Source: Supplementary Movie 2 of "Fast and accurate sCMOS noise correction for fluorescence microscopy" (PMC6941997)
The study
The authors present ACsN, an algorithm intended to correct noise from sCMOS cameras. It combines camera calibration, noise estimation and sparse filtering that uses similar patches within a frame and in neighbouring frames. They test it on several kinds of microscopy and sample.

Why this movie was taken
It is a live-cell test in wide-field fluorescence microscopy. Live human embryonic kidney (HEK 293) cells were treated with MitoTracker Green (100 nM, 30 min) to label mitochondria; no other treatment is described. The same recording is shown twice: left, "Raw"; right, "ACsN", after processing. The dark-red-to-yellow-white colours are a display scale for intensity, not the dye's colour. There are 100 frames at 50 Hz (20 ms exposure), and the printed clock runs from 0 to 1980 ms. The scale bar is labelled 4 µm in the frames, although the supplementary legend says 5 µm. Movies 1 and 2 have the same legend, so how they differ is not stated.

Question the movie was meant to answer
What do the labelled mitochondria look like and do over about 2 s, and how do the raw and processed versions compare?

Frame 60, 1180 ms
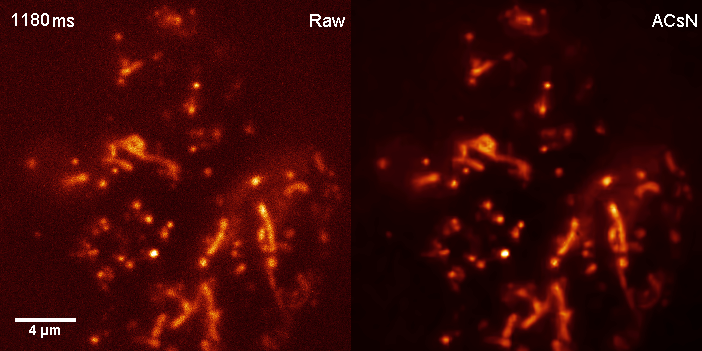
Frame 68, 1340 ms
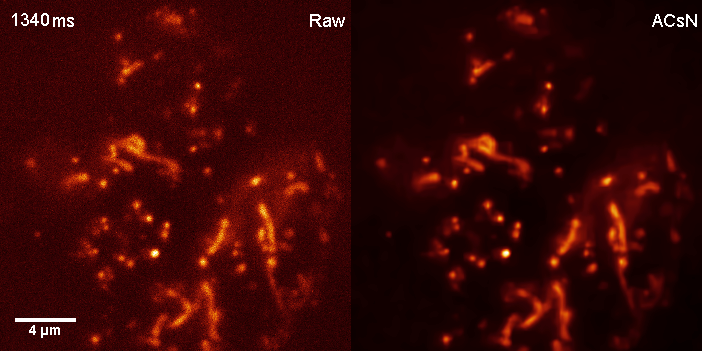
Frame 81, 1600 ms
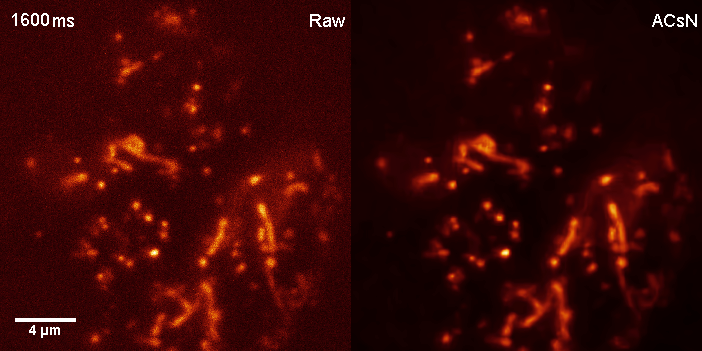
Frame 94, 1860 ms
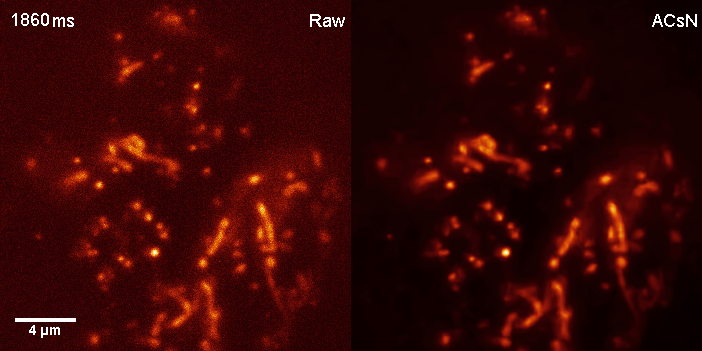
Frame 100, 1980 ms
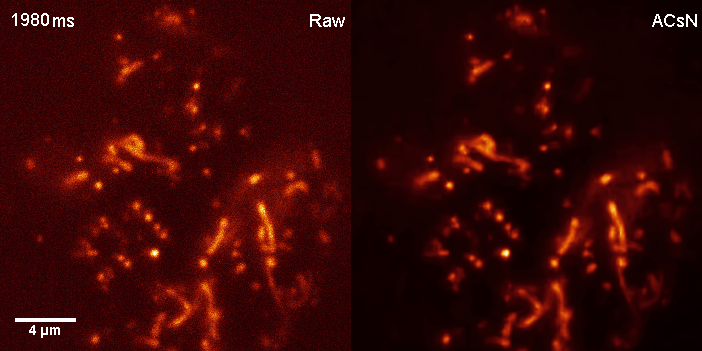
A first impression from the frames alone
The swinging mitochondrion ends in line with three neighbours, making a row of four dots. The notes describe a swing around one neighbour but not where it ends. In the close-ups, the mover leaves the outer side of its partner, passes above it and by frames 97-100 sits between the partner and the two upper dots. The four then form a nearly straight, fairly evenly spaced row, with steps of roughly 0.7 to 1.1 µm estimated by eye. Random jostling need not end on a line. The dots could share one microtubule, or be beads of one thin or pearled tubule whose links are too dim to see. A mitochondrion swinging onto a track already holding others would be a small example of track capture. The movie ends just as the row forms, so chance alignment remains possible.

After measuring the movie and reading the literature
Moving mitochondrion reaches an existing row of three
In a 2-second film of live human kidney cells, one small mitochondrion moves past a neighbour and reaches a line already marked out by three others in the last four frames, still moving fast and at a steep angle, so joining a track is not shown and what happens next is not filmed.

What cannot be tested comes first: the film stops within 20 nm of the line, so whether the mitochondrion crosses, stops or turns along it is unseen, and no microtubule or membrane is labelled.

Most mitochondria in this field barely move in two seconds. One dot at the right of a ring-like cluster travels a net 1.19 µm, against 0.05-0.13 µm for its partner and the two dots above. I fitted them together in every raw frame and again in the denoised half; the two agree within a tenth of a pixel.

The first reader saw correctly where it ends. Its distance from the line through the other three falls from 1.13 to 0.02 µm, and the four dots finish within 0.027 µm rms of straight. The steps, 1.04, 0.87 and 0.67 µm, shorten rather than being even. The row is straight to 0.045 µm in four frames only, 97-100.

Two facts argue against track capture so far. The other three dots were collinear in all 100 frames, so only one dot had to reach the line. And it arrives without slowing: after a pause around frames 75-84 it heads for the line at 1.1-1.4 µm/s. Its last six frames, at 1.84 µm/s, rank second of 95 equal windows, though eight-frame windows put the last tenth of 93; the heading stays 56-66 degrees from the row.

The counts cut the other way. Of ten movers here, only this one ends in a straight row of four; another is in one for two frames; none of four in Movie 1 is. Straight chains elsewhere in the field come mostly from one static place, so I no longer call rows common. Even so, if the mover stays 0.64 µm from a partner lying on the line, 6-11% of orbit angles give a row this straight, and one such event proves no mechanism.

A hidden tube is not shown. Light between the mover and its neighbours does not clearly exceed the blurred-spot fit (5.8+-3.3 and -9.4+-4.1), while the two upper dots do show extra light (29.8+-2.2); fainter links would escape. A pivot and a straight pass fit equally. Dimming of the mover, partner and bright dot hints at a depth change, so the row is a projection.

The source paper uses these movies to show denoising, and its live-cell panels show the other field. The nearest paper opened reports HEK293 mitochondria moving at about 1 µm/s; co-alignment with microtubules is also published. I judge this a real instance of ordinary motility whose last frames look orderly.

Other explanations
1. Capture onto a shared microtubule, about 12%. For: the other three are collinear throughout; rows are rare among movers. Against: no slowing or turn by frame 100. A stop just after the film ends is not excluded.
2. Beads of one thin or pearled tubule, about 5%. Against: M moved net 1.19 µm while D1, D2 and P moved 0.05-0.13 µm. Neck brightness beyond the fit, frames 96-100: D2-M 5.8+-3.3, M-P -9.4+-4.1; the same test finds D1-D2 at 29.8+-2.2. D2-M is weakly positive, so a faint link would be missed, and D1-D2 may itself be a link.
3. Tethered pivot about P, about 35% as a description of the path, compatible with either 1 or incidental alignment. For: constant separation in frames 61-100. Against: separation fell from 1.23 µm first; a straight pass fits as well. The M-P neck excess in frames 1-84 (24-31) could mean contact, but is there at 1.2 µm too, where P's lobed shape explains it.
4. Camera motion, denoising or splicing artefact, <2%: raw and ACsN agree, neighbours stay still, frame differences are steady.
5. Depth change: M's fitted flux falls 1990 to 1427 (frames 61-70 to 91-100); P and the bright dot also drop while D1 and D2 do not. The row is shown only in projection.
The remaining probability is for causes not listed.

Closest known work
Nearest: PMC8700340 (opened, passages). Same: HEK293 mitochondria moving, maximum about 1 µm/s in control and 3 µm/s with stabilised microtubules, barely moving with vinorelbine. Differs: 0.5 s interval, no row geometry; here up to 1.84 µm/s over 6 frames, where short windows inflate maxima. Left as new: only the geometry of one alignment.
PMC10008531 (opened, passages): Xenopus melanocyte mitochondria co-orient with microtubules, lost in nocodazole; microtubules pass on their jitter. Differs: population orientation.
PMC4565121 (opened, passages): theory of mitochondria meeting at microtubule crossings or on one fibre.
PMC13627768 (opened, passages): pearling review, about 1 µm wavelength, continuous contour; continuity is not seen for M.
PMC3359327 and PMC6013701: not opened, abstracts only; kiss-and-run fusion; transport of rod-like mitochondria.

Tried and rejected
Dwell on the line: frames 97-100 only. Slowing or turning on arrival: none. 'Fastest at the end': dropped, it is second of 95 or tenth of 93 depending on window. 'Crosses the line': narrowed to 'reaches'. 'Rows are common in this field': withdrawn, mostly one static site, and 1 of 10 movers ends in one. Neck signal: none clear, with D1-D2 as positive control. Pivot versus straight path: not separable. R+G+B was used as brightness, monotonic but not linear, so fluxes are relative. The orbit-angle null was chosen after seeing the row and is not a formal p value.

